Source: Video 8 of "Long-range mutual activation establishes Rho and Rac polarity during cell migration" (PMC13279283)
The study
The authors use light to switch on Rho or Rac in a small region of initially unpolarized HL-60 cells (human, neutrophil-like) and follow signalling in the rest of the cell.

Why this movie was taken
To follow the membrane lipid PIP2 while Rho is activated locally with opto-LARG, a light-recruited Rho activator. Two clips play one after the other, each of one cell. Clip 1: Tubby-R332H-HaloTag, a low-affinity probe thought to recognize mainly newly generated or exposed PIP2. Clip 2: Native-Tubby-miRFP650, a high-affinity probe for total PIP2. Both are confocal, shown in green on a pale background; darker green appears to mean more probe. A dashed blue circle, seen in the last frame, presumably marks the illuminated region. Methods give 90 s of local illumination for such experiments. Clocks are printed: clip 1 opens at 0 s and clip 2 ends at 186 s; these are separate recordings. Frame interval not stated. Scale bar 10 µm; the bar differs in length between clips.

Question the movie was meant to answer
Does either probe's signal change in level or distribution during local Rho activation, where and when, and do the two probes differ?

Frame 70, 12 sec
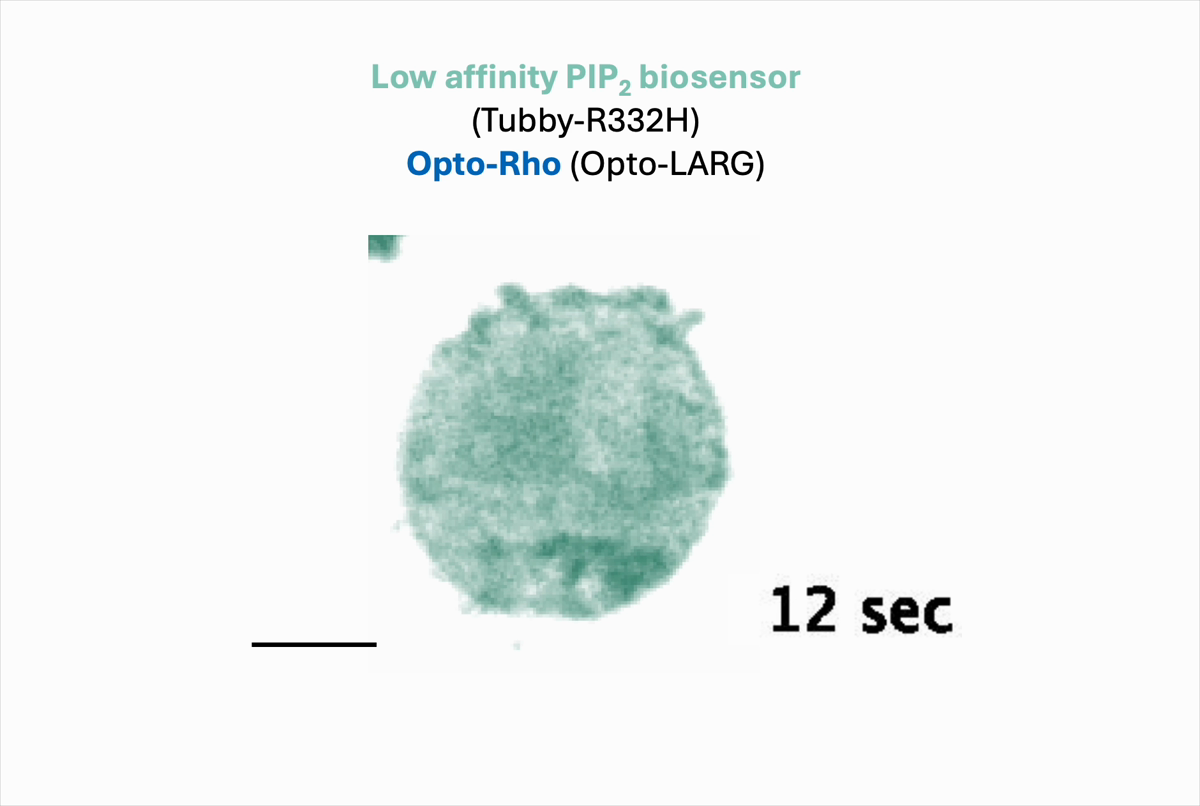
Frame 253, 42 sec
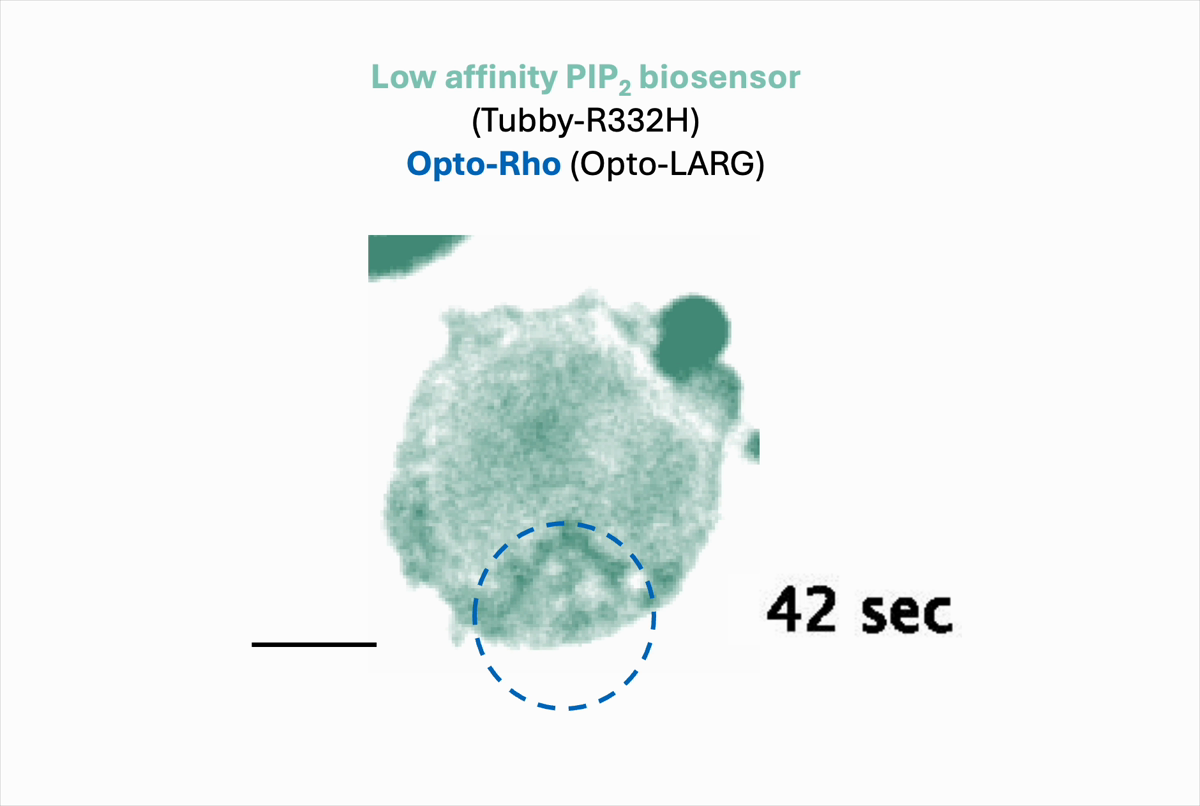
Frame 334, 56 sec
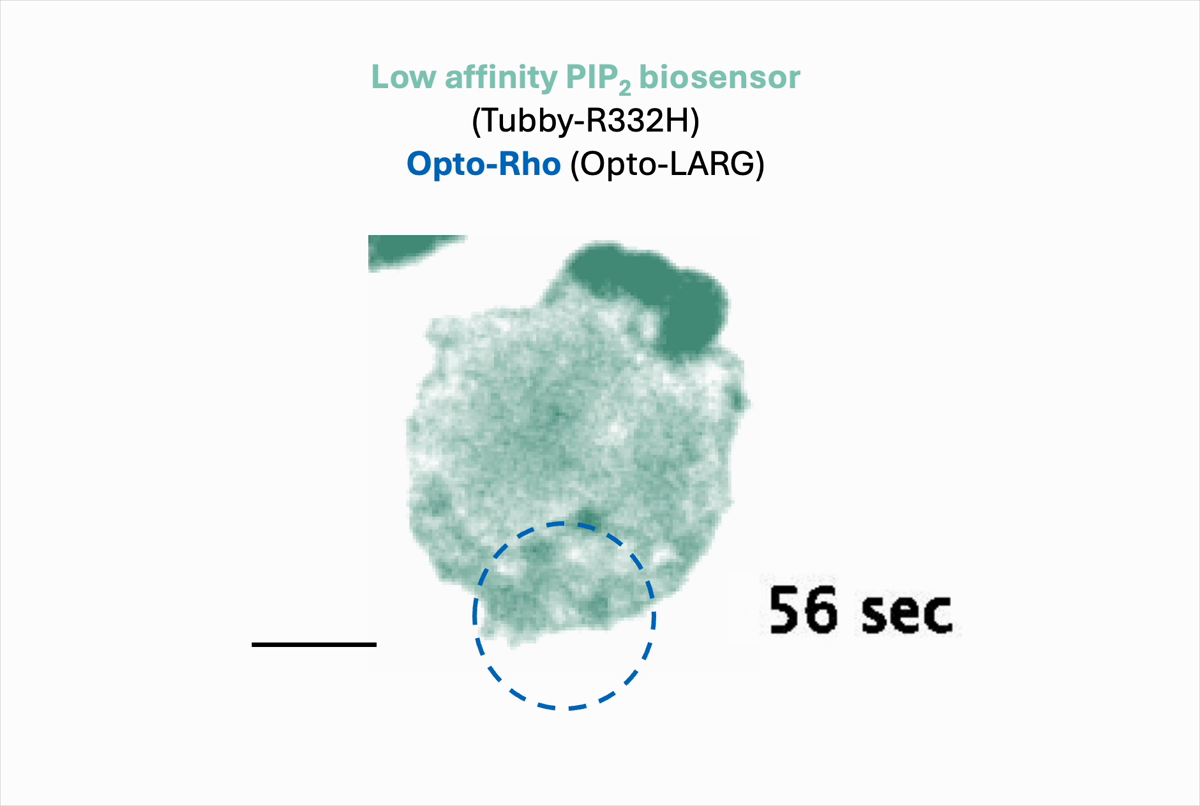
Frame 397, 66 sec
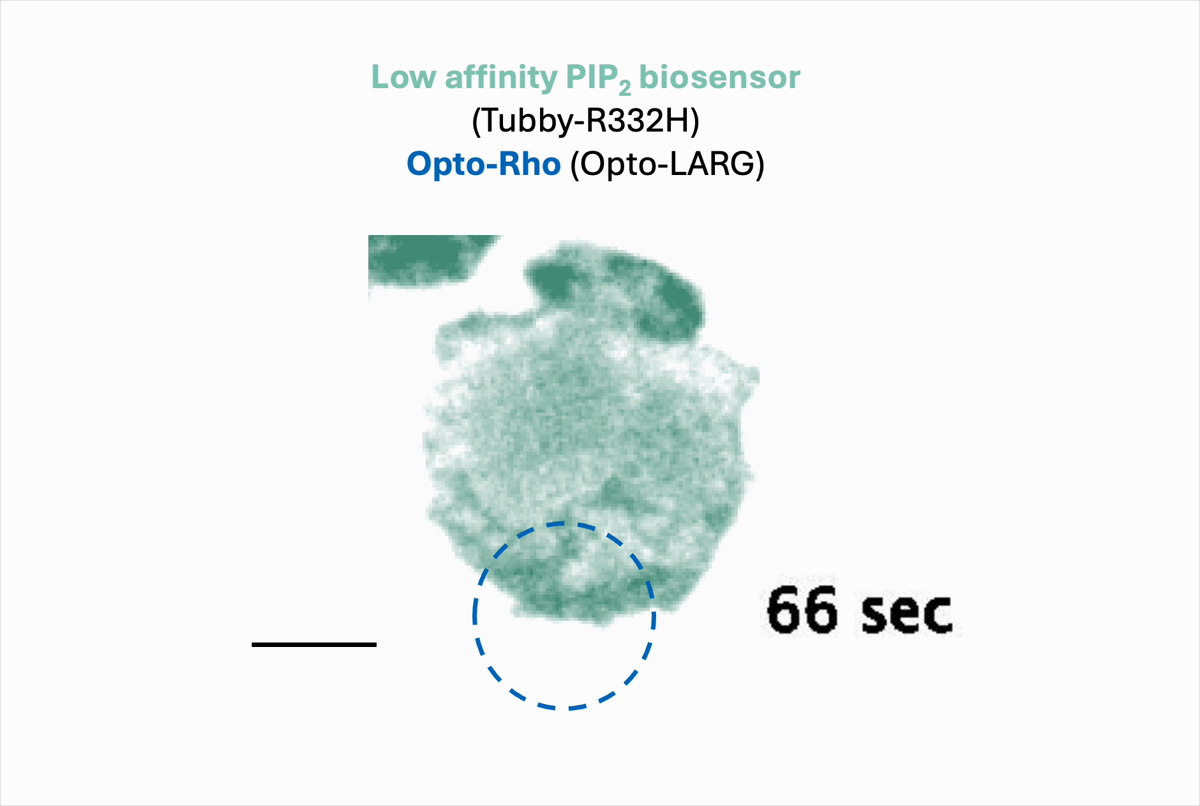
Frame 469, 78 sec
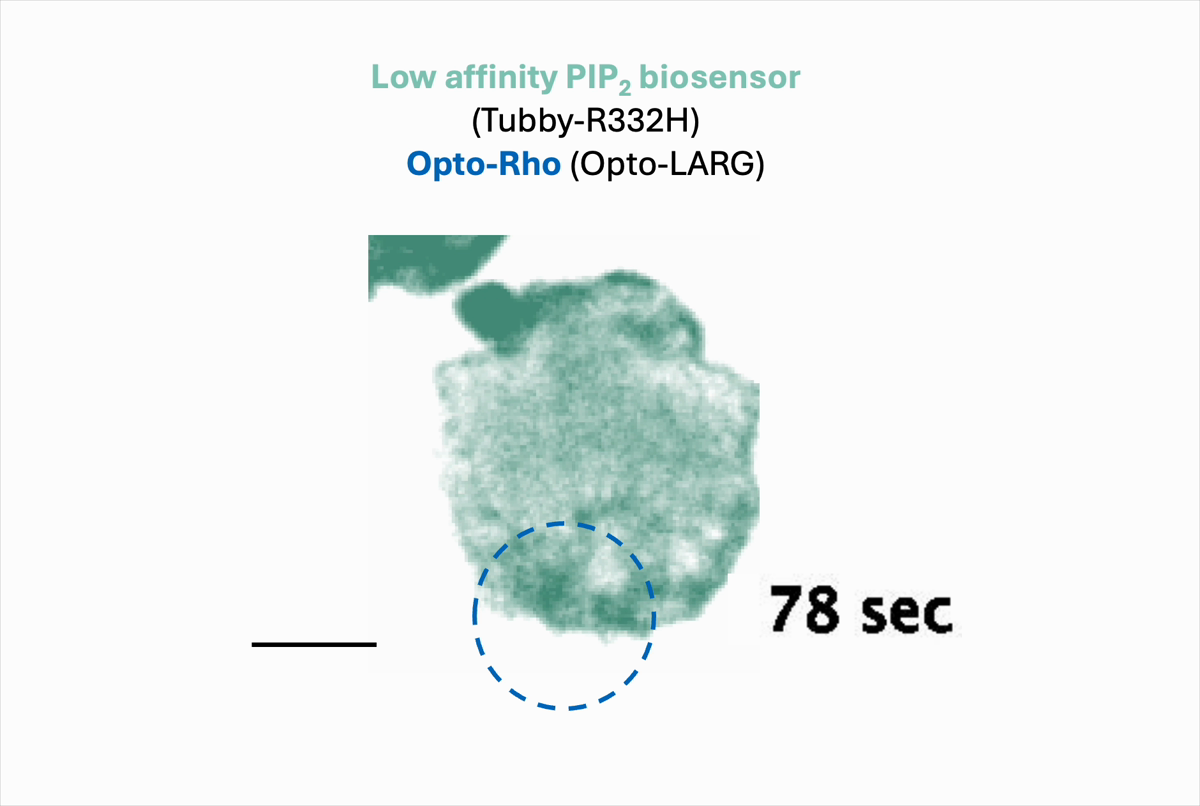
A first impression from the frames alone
Low-affinity PIP2 probe surges far from the Rho site, while total PIP2 in the other clip stays nearly even. Seen: from about 24-26 s, roughly 12 s after the target appears, Tubby-R332H reaches the display limit in far blebs. It stays there in the cap to about 60 s, then fades. The lit region shows no matching rise over that time. In clip 2, Native-Tubby shows no obvious redistribution. Inference: contraction could detach membrane from cortex at a distance and free PIP2 that ERM and other proteins had held. Accessible PIP2 could then rise without new synthesis and give Rac or PI3K signalling a substrate opposite Rho. Thick, organelle-free bleb cytoplasm is the main rival explanation, and there is one cell per probe.

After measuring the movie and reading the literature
PIP2 probe fills blebs far from Rho
When Rho is switched on at one side of a cell, a weakly binding PIP2 probe lights up blebs on the far side, as the paper itself reports and plots; in the one cell shown the glow fills the blebs rather than outlining their membrane, which leaves it untested how much is membrane PIP2 and how much is loose probe.

The test that would settle the cause, an inert cytosolic protein or binding-dead Tubby in the same blebs, is absent from these movies, and two indirect checks go against the reading I lean to. There is one cell per probe.

What is seen is firm. In clip 1, after Rho is switched on at one edge, far blebs become the darkest part of the cell in the Tubby-R332H channel. Saturated far area is zero at frames 97-145, 9.4 um2 at frame 157 (about 26 s) and 57 um2 at frame 277, then falls after about 60 s. Two corrections: these are two bleb events, the first fading before the second, and later blebs saturate again after the light is off. And the lit margin does rise, but late: flat to about 58-60 s, then from about 0.95 to 1.3-1.4 times the body. In clip 2 the Native-Tubby rim stays even between lit and far arcs within about -13% to +11%, and its blebs are not bright.

The paper reports this as a main result. Fig. 5a appears to show the same cell, Fig. 5b plots a rise of about a third over 34 blebs, Fig. 5c,d show near-flat Native-Tubby, and the text gives the first reader's explanation: detachment of linkers frees PIP2 for PI3K and Rac. Extended Data Fig. 6 finds that synthesis inhibitors do not lower the peak while neomycin does.

What the pixels add is a caution. In 2 of 2 profiled blebs at onset the signal is highest inside, with no outer rim, though clipping would hide a brighter rim. Three of three blebs in the 293T panel and the front of one migrating cell are also filled. That fits soluble probe in organelle-poor cytoplasm; the Methods passage read describes no cytosolic normalisation. Against it, the interior of a Pak-PBD bleb rose only from about 0.37 to 0.40 on blebbing, before a rim of 0.70 formed, and Native-Tubby, with an appreciable body signal, gave no bright blebs. Fading and later R332H blebs show a broad shell. Neomycin lowers the rise. So bleb cytoplasm alone may not explain so large a change.

I put lumen filling as the main source at about 45%, freed PIP2 at 35% and focal plane or thickness at 15%. The cause cannot be told from this movie. The observation is real and already published, so I score it low.

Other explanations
1. PIP2 exposed by membrane-cortex detachment as the main source (the authors' and first reader's reading): about 35%. For: neomycin effect and synthesis inhibitors not lowering the peak, ezrin thinning on the far side in the one cell of Video 7 and linker depletion in Extended Data Fig. 5, near-flat Native-Tubby, no large fill by Pak-PBD or Native-Tubby. Against: no outer rim at onset in 2 of 2 blebs; 10 mM neomycin is not specific (established knowledge).
2. Focal plane or thickness, a round bleb filling the section better than the cell: about 15%. For: the outline grows over 0-12 s. Against: no jump in the Pak-PBD or Native-Tubby blebs, which are other cells and planes. Hard to separate from lumen fill.
3. Display saturation alone: rejected; first-bleb median rises 0.66 to 0.99 between frames 145 and 157.
4. De novo PIP2 synthesis: under 5%; inhibitors leave the peak near control.

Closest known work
PMC13279283 (source; opened): same movie, finding and inference; nothing of the observation is left as new. What remains is only a caution about lumen against rim in this clip.
PMC13364714 (opened at matching passages): PIP2 concentrates at the tip of stable leader blebs in confined melanoma cells; no local Rho activation in the passages read.
PMC6391022 (abstract only): cytoplasm flows into inflating blebs of zebrafish germ cells; no PIP2 probe.
PMC7817837 (abstract only): cytoplasm of expanding blebs is more disordered than that of retracting ones; not about PIP2.
PMC4712823 (abstract only): Tb-R332H judged the best PIP2 reporter in fly photoreceptors.
PMC10445746 (abstract only): tubby domain segregates into ER-plasma membrane junctions.

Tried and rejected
Saturation as the whole explanation: rejected. Splices: each image is held about 12 frames, none found inside clip 1. First neighbour measurement used the wrong rows and read background, and the first area count cut off the top of the panel; both redone in a check. Lit-region values after about 100 s not used, as the cell leaves the circle. Unlit-neighbour comparison weak, expression unknown. Native-Tubby bleb segmentation finds small edge pieces and misses some visible blebs. Withdrawn from my first version: 'within a few per cent' for the Native-Tubby rim (it is -13% to +11% over the frames listed), and using Pak-PBD only as support, since its small interior rise counts against lumen filling. Lumen-fill probability lowered from 60% to 45%.

